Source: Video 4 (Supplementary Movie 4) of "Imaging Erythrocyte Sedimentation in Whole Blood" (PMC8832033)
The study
The authors compare three optical methods (blue-light transmission, two-photon and light-sheet microscopy) for viewing how human erythrocytes are arranged while blood from healthy donors settles at rest.

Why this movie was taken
It is the light-sheet recording. Erythrocytes were resuspended at 45% hematocrit in their own plasma, stained with Atto 647 carboxyl, in a vertical FEP tube of 1.6 mm inner diameter. Plasma fluorescence is bright; erythrocytes are unstained and dark. The view lies below the boundary between cell-free plasma and erythrocytes. The supplement describes each frame as a reconstruction from a surface scan, following the curved inner tube wall; light penetrates only about 100 µm into the sample. Single panel, width 1.22 mm. The printed clock runs from 00:00 to 01:53 min:s over 114 frames, about 1 s per frame, as in the supplement; the main text instead gives 7.9 s per scan. Time since settling began is not stated for this movie.

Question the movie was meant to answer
How are erythrocytes and plasma arranged near the tube wall during sedimentation, and how, if at all, does each move or change over time?

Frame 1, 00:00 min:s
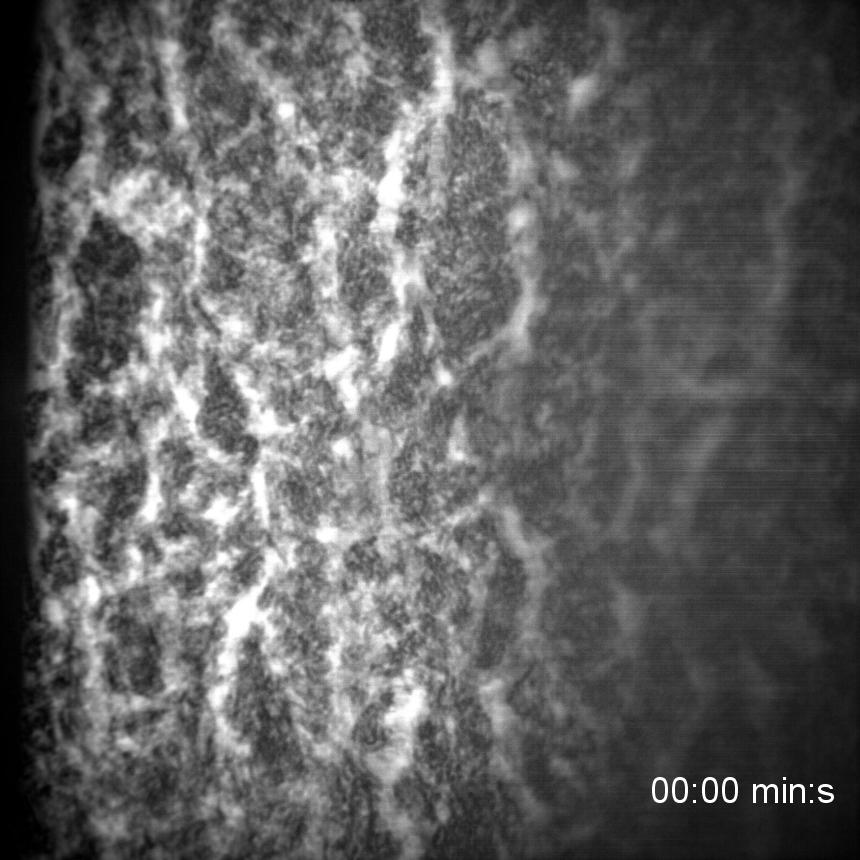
Erythrocytes in resting blood are denser than plasma and sink, but they rarely sink alone. In other work, fibrinogen and other large plasma proteins make the discs stack into rouleaux, which join into larger aggregates and, at a hematocrit near 45%, into a connected, gel-like network. As that network compacts under its own weight, the plasma it displaces must escape upward. The experiment asks whether plasma seeps evenly through the pores or collects in channels, and whether the cells move as clumps or as a connected mass.

Here the erythrocytes are already aggregated: unstained cells form dark patches tens to over a hundred micrometres across, far larger than one 8 µm cell. The fine, streaky grain inside them probably reflects rouleaux with dyed plasma in the gaps, though single cells cannot be identified confidently. Between patches, plasma has gathered into bright seams roughly 20–40 µm wide, many running lengthwise along the tube, branching and joining around the aggregates. This resembles a network with emerging drainage paths, but one frame cannot show flow, and only the outer 100 µm or so is sampled. The fading across the tube probably reflects lost light, not less plasma.

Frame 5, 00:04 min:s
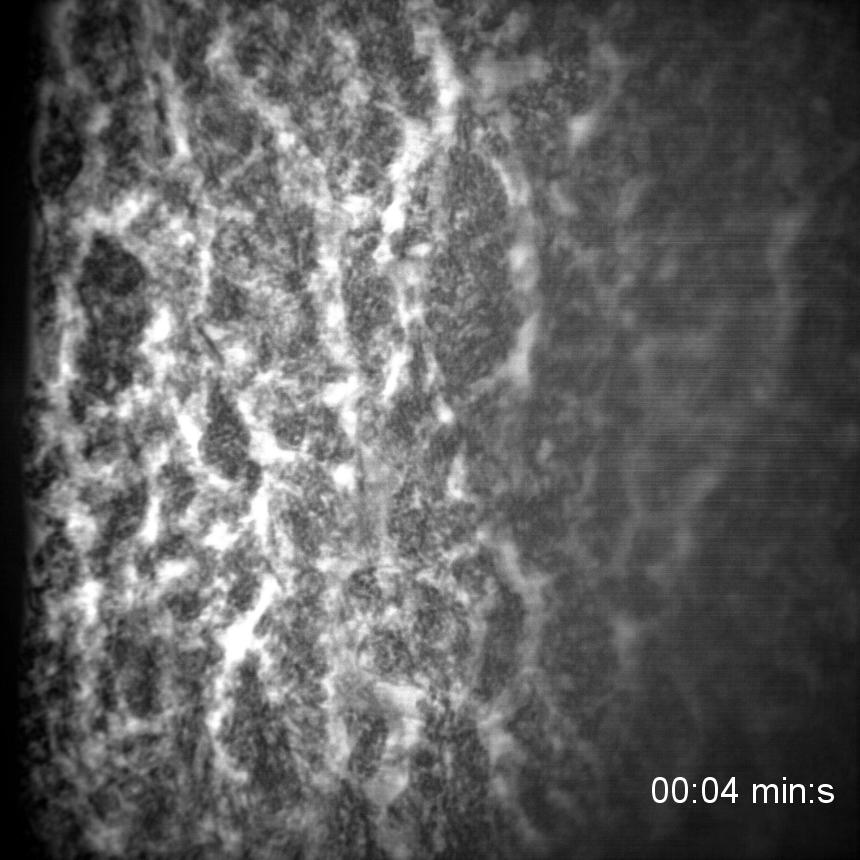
The erythrocytes are settling as a connected mass: neighbouring aggregates descend together, keeping much of their shape and order, as expected if a rouleaux network bears weight and transmits it between clumps. The teardrop-shaped aggregate and the branched plasma seam below it move down about 35 µm, while the large oval aggregate and its border move nearer 50 µm, roughly 9–13 µm/s by the printed clock (several-fold slower if each scan took 7.9 s). Aggregates near the brighter lateral edge seem to move less, so the network probably shears slightly, perhaps through wall drag.

The seams travel down too, so they are gaps belonging to the network rather than fixed channels. Plasma inside them may still be rising, but evenly dyed fluid would not reveal it. Local rearrangement also occurs: a bright seam beside the oval aggregate shortens and breaks up, and lower down a plasma pocket changes into a slanted streak, suggesting that cells shift and partly close or redirect the gaps.

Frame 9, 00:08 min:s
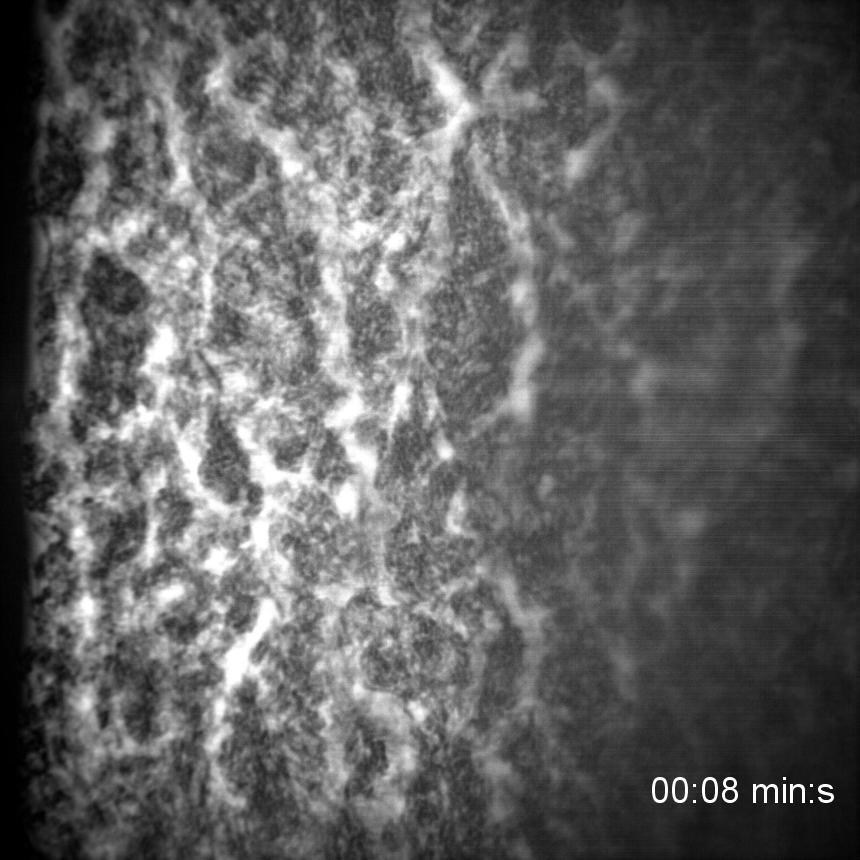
The erythrocyte network keeps sinking at about its earlier pace, but plasma is being redistributed within it. The small teardrop aggregate drops roughly 30 µm and the lower border of the large oval one nearly 50 µm, while aggregates by the brighter lateral edge move less. That persistent gradient strengthens the case for shear within the mass, though wall drag as its cause remains a guess.

The plasma branch left of the oval aggregate's upper part progressively dims and breaks into short remnants, while the oval's upper end tapers. Between the teardrop and the oval, separate plasma pockets lengthen into an oblique seam. Cells probably crowd into one gap as neighbouring aggregates part to open another, diverting plasma in a network that yields without losing its overall order. Movement of cells or plasma in depth, across the imaged surface, could also contribute. The dye still does not show whether plasma is flowing upward inside these seams.

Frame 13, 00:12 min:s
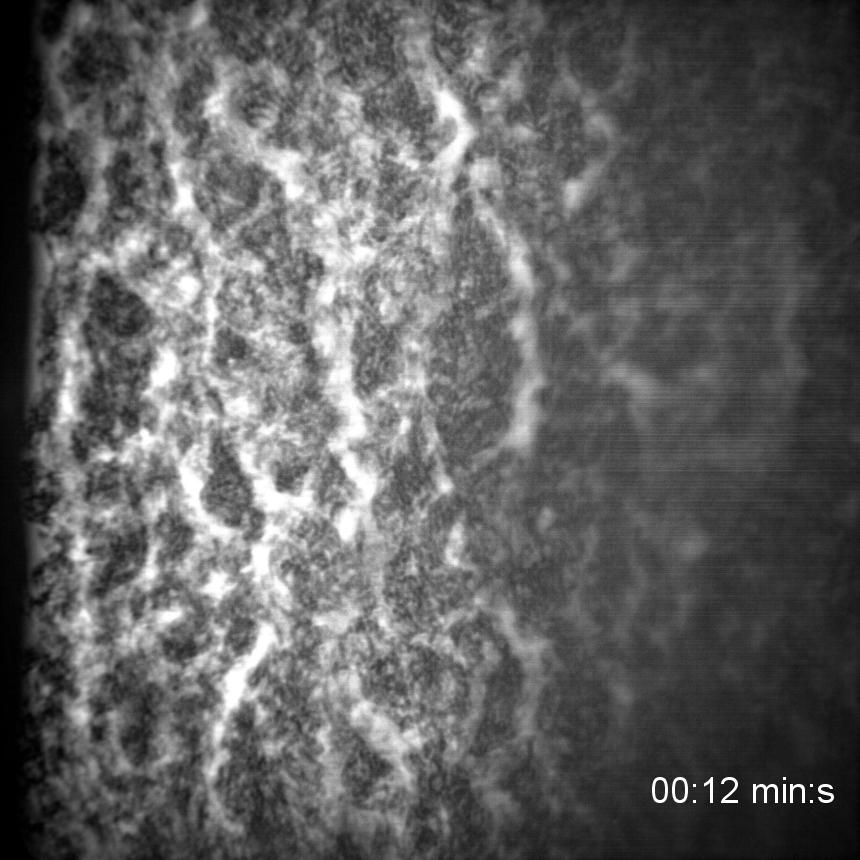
The erythrocyte network goes on sinking as one mass, and the plasma within it is now joining into a longer, more continuous path. Between the teardrop and oval aggregates, a lengthwise plasma seam that was interrupted by cell-filled gaps fills in, widens and connects with the oblique seam below, giving an almost unbroken channel about 300 µm long. The finer streak by the lower flank of the oval shrinks and dims meanwhile, so plasma is probably concentrating in one route as cells close off another, although movement in depth could look similar.

The teardrop descends about 35 µm, the oval about 42 µm and aggregates by the brighter lateral edge 25–30 µm, so the shear described earlier persists unchanged. Above the oval, a separate plasma pocket appears beside the seam junction, so local rearrangement is not confined to the growing channel. In other work, channels in the aggregated cells enhance the upward flow of plasma [PMC8067274], which would favour such merging, but upward flow remains unseen.

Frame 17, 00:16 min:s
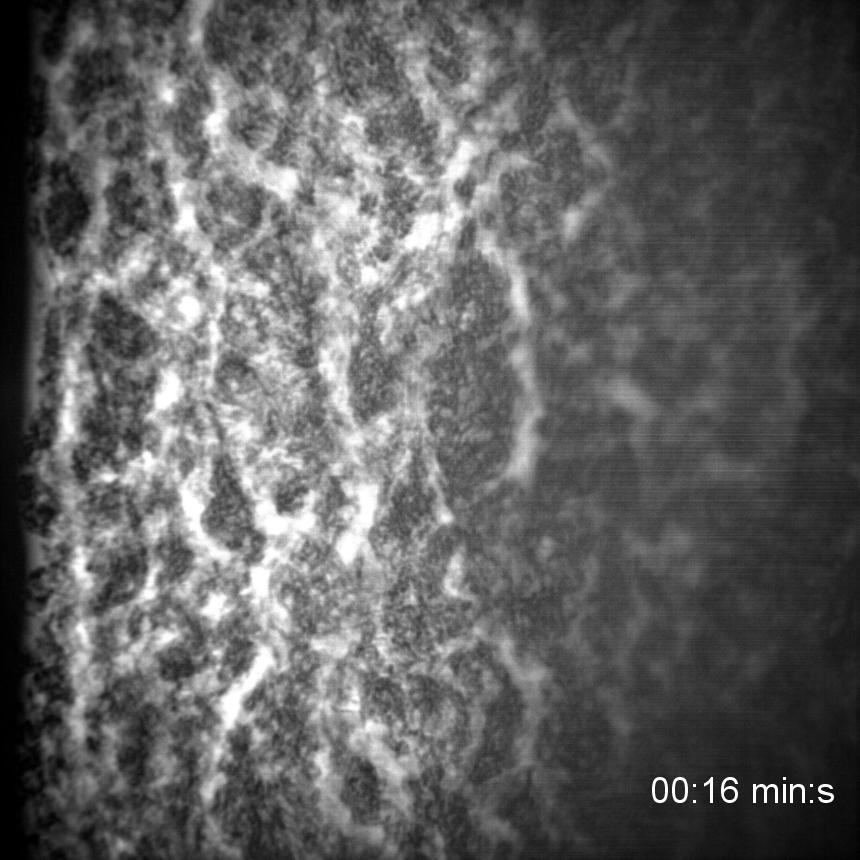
The sinking erythrocyte network is now breaking up the long plasma channel that had just formed, so these drainage paths look short-lived. Between the teardrop and oval aggregates, the channel's upper stretch narrows and dims. Its middle then fills with grainy, cell-rich material, leaving the bright lower pocket cut off. The earlier idea that plasma was concentrating into one lasting route therefore needs revising: that connection held only a few seconds of clock time.

Plasma collects elsewhere meanwhile, where the network is being stretched. A dark aggregate above the oval sinks only about 25 µm while the oval sinks about 45 µm, so the space between them grows by roughly 20 µm. Bright patches there grow and join the seam junction, forming an oblique band roughly 200 µm long. Plasma probably enters as the lagging cells pull apart, although material moving in depth could look the same.

The teardrop descends about 33 µm and aggregates near the brighter lateral edge about 25–30 µm. Settling is slightly slower than at the start, and upward plasma flow remains unseen.

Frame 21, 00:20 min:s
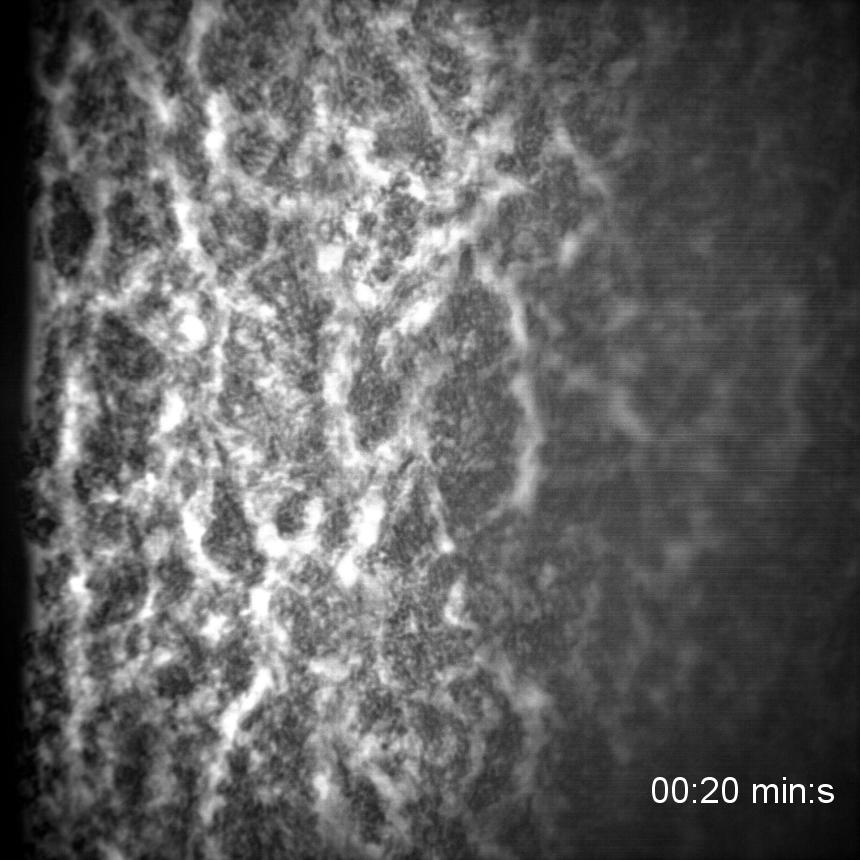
The erythrocyte network keeps descending as a connected mass while it continues to be stretched above the oval aggregate and plasma is traded between nearby gaps. The oval sinks about 40 µm, but the dark aggregate above it only about 20 µm, widening the space between them by another 20 µm. The teardrop sinks about 32 µm and aggregates near the brighter lateral edge 26–28 µm, so the side-to-side shear is undiminished.

The oblique plasma band above the oval thins and loses its broad bright patches, and a side branch farther toward the lateral edge also fades. Beside them, small plasma pockets brighten, and the oval's upper flank gains a more distinct streak. Small dark clusters there, probably bits of rouleaux, stand out against plasma. The stretching suggests that cells are being drawn apart there, though movement in depth could mimic this.

The long channel has not reconnected: its upper stretch now curves beneath a small aggregate instead of reaching the lower pocket. Plasma also wraps farther around another small aggregate beside the teardrop. The larger aggregates thus outlast the passages between them, and upward flow remains undetectable.

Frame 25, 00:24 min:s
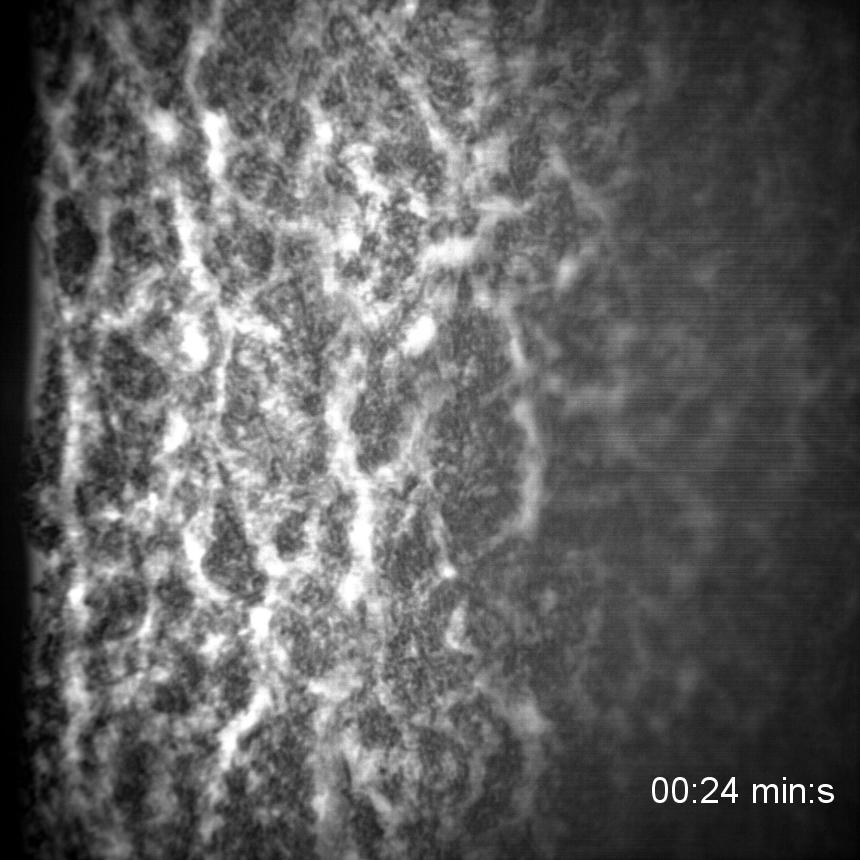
The descending erythrocyte network has reopened the long plasma channel between the teardrop and oval aggregates, so this passage behaves like an intermittent gap rather than one lost for good. The cell-rich plug still separates the two stretches midway through the interval. Plasma then brightens at the lower end of the upper stretch, and within about a second a thin bridge crosses the plug and widens into a nearly continuous seam roughly 300 µm long. The formerly slanted lower pocket becomes a lengthwise part of it.

Neighbouring plasma dims meanwhile: the rim around the small aggregate beside the teardrop loses much of its brightness. Shifting aggregates probably reopened a weak spot while squeezing nearby gaps, perhaps helped by plasma pressure, although cells moving in depth could also explain it.

The teardrop sinks about 27 µm and the oval's border about 35 µm, with roughly 20–25 µm near the brighter lateral edge, hinting at slightly slower settling. Upward flow is still undetectable.

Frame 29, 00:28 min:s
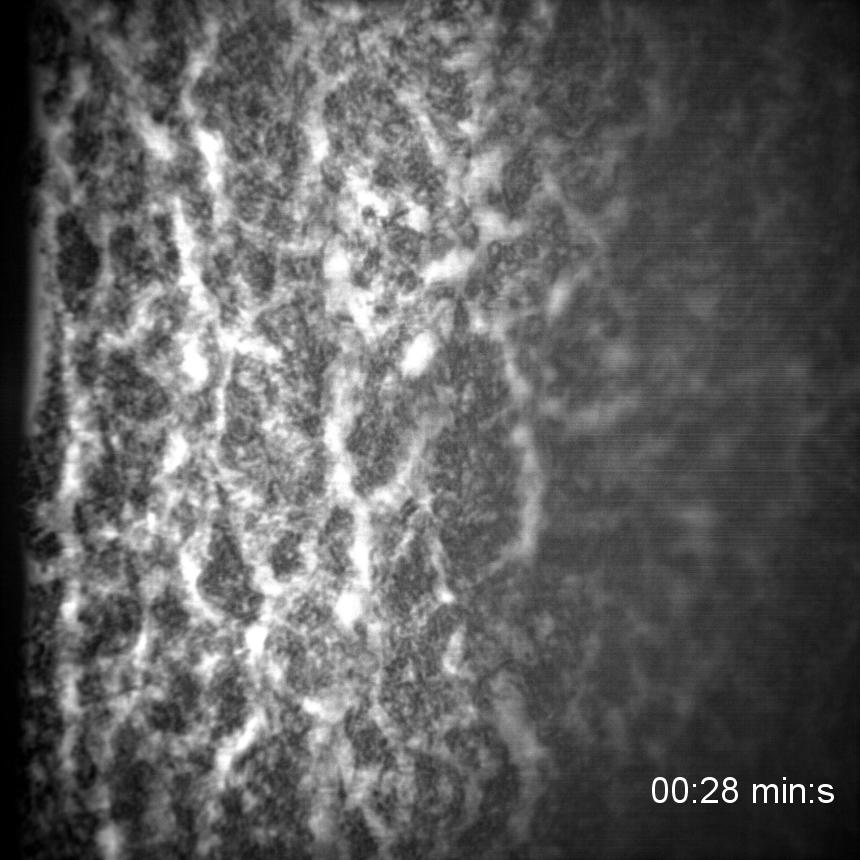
The reopened plasma channel between the teardrop and oval aggregates holds this time, so the network can carry an intact passage downward as well as repeatedly break it. The channel stays nearly continuous from its upper stretch through the former plug to the bright lower pocket. Meanwhile a branch curving beneath the neighbouring small aggregate becomes clearer and joins it in a Y. Plasma is probably being shared between adjoining gaps as the aggregates move slightly apart, although material moving in depth could also sharpen the branch.

The network still sinks as a connected mass, but more slowly: the teardrop descends about 28 µm, the oval about 35 µm and aggregates near the brighter lateral edge about 24 µm, roughly a fifth less than over the first four seconds. The slowing hinted at earlier is therefore real, and the shear persists. Above the oval the network keeps stretching, the space to the next dark aggregate widening by about 16 µm. The thin lengthwise seam there dims while small dark cell clusters remain within bright plasma, so rearrangement continues. Upward flow remains undetectable.

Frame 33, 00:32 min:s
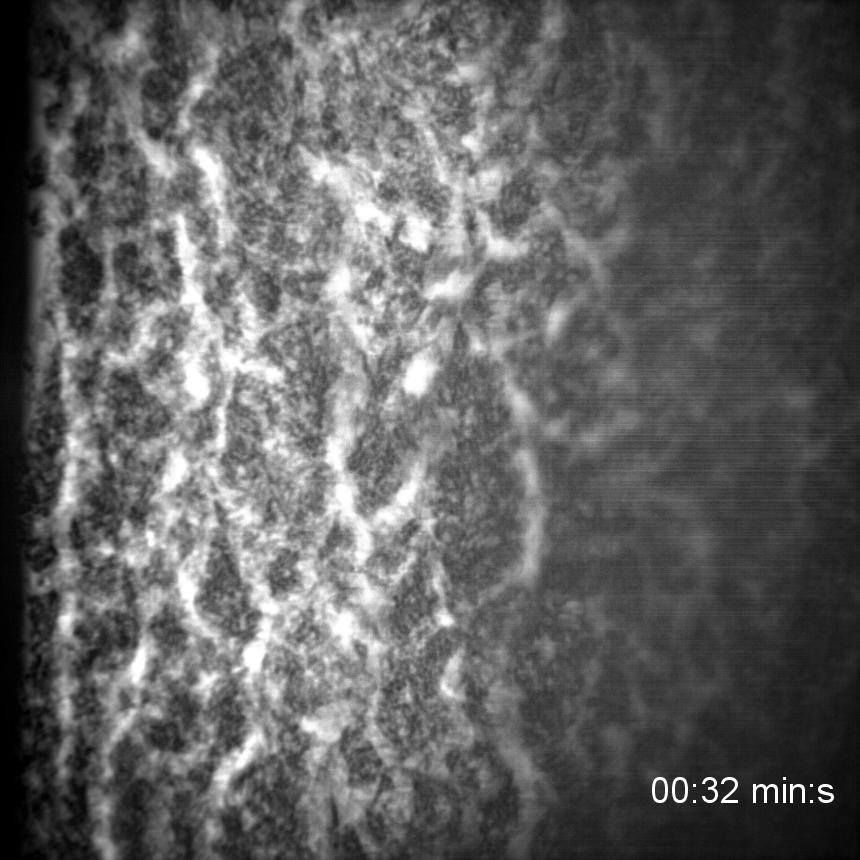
The descending erythrocyte network breaks the plasma channel between the teardrop and oval aggregates again, so the passage that seemed to hold lasted only several seconds. Its stretch below the Y junction stays continuous at first, then narrows, and finally grainy, cell-rich material separates it from the shrinking lower pocket. The branch beneath the small neighbouring aggregate brightens and widens meanwhile. Shifting aggregates are probably squeezing one arm and opening the other, although movement in depth could look similar.

Above the oval, the lengthwise seam loses its upper part while plasma pockets link into an oblique band roughly 150–200 µm long, in the zone where the cells above still lag behind the sinking oval. Below and lateral to the teardrop, another plasma seam brightens and lengthens, so the exchange is widespread.

The teardrop sinks about 25–27 µm, the oval about 33 µm and aggregates near the brighter lateral edge about 23–25 µm. Settling thus goes on slowing gradually with its shear intact, and plasma flow within the seams remains unseen.

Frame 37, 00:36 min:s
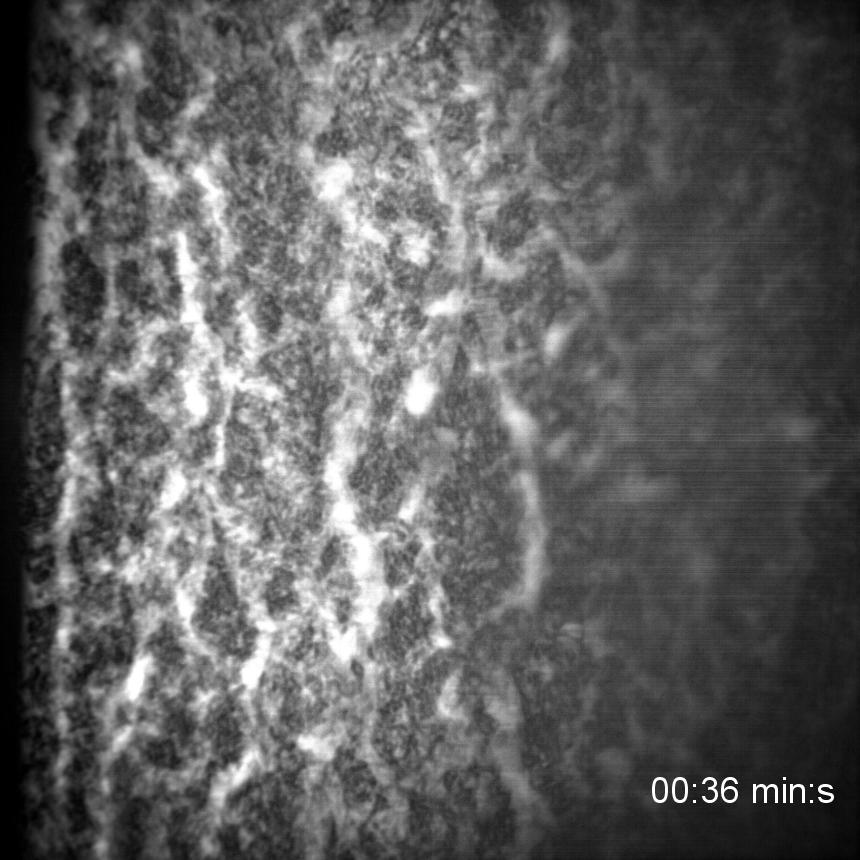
The sinking erythrocyte network reopens the plasma channel between the teardrop and oval aggregates, this time wider than before. By 00:33 the stretch below the Y junction extends downward into the cell-rich plug. Over the next two to three seconds it broadens to about 30–40 µm and meets the lower pocket. The side branch beneath the small neighbouring aggregate shrinks meanwhile and detaches from the junction, the reverse of the last exchange. Repeated opening and plugging at this site suggests a weak zone where loosely held cells shift aside and return, perhaps helped by plasma pressure; material moving in depth remains an alternative.

Above the oval, the oblique plasma band breaks up, leaving a brighter, compact pocket at its upper end, while the lengthwise seam regains its upper part. The stretch there is nearly over: the space to the aggregate above widens by only about 5 µm.

The teardrop sinks about 25 µm, the oval about 31 µm and aggregates near the brighter lateral edge 22–25 µm. Sheared, gradually slowing settling thus continues while plasma routes switch within seconds. The channel's downward extension does not show which way plasma flows.

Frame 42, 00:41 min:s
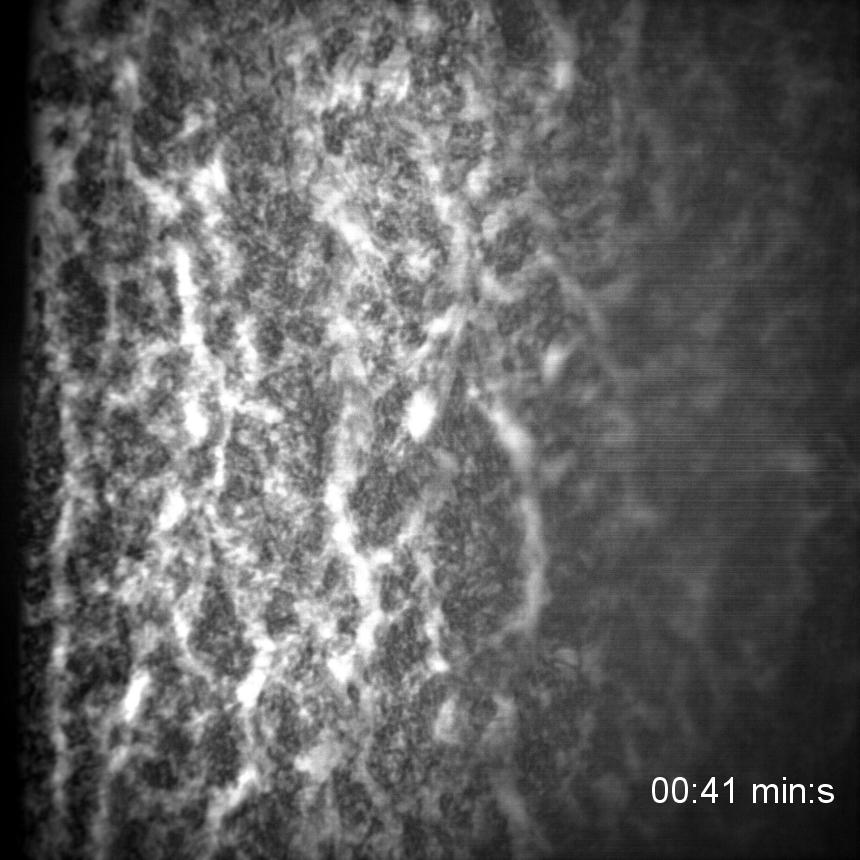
The erythrocyte network narrows the plasma channel between the teardrop and oval aggregates without plugging it, so this passage can shrink gradually as well as open and shut. Its broad middle thins from about 40 to 25 µm over these seconds and the lower pocket shrinks, yet the seam stays continuous. A short plasma spur meanwhile grows from its side toward the branch beneath the small neighbouring aggregate, nearly restoring the Y. Cells are probably crowding back into the channel as that aggregate's lower edge loosens, though movement in depth could look similar.

Above the oval, the compact plasma pocket noted earlier draws out into an oblique streak and a nearby pocket dims. Higher still, new bright patches appear between cell clusters, so plasma keeps redistributing there.

Over five seconds the teardrop and aggregates near the brighter lateral edge sink about 28 µm and the oval about 35 µm, or roughly 5.5–7 µm/s, clearly slower than the opening 8–11 µm/s. On the opposite, dimmer side the cells have slowed much less, still descending nearly 50 µm, so the shear across the mass is growing. Plasma flow direction remains unseen.

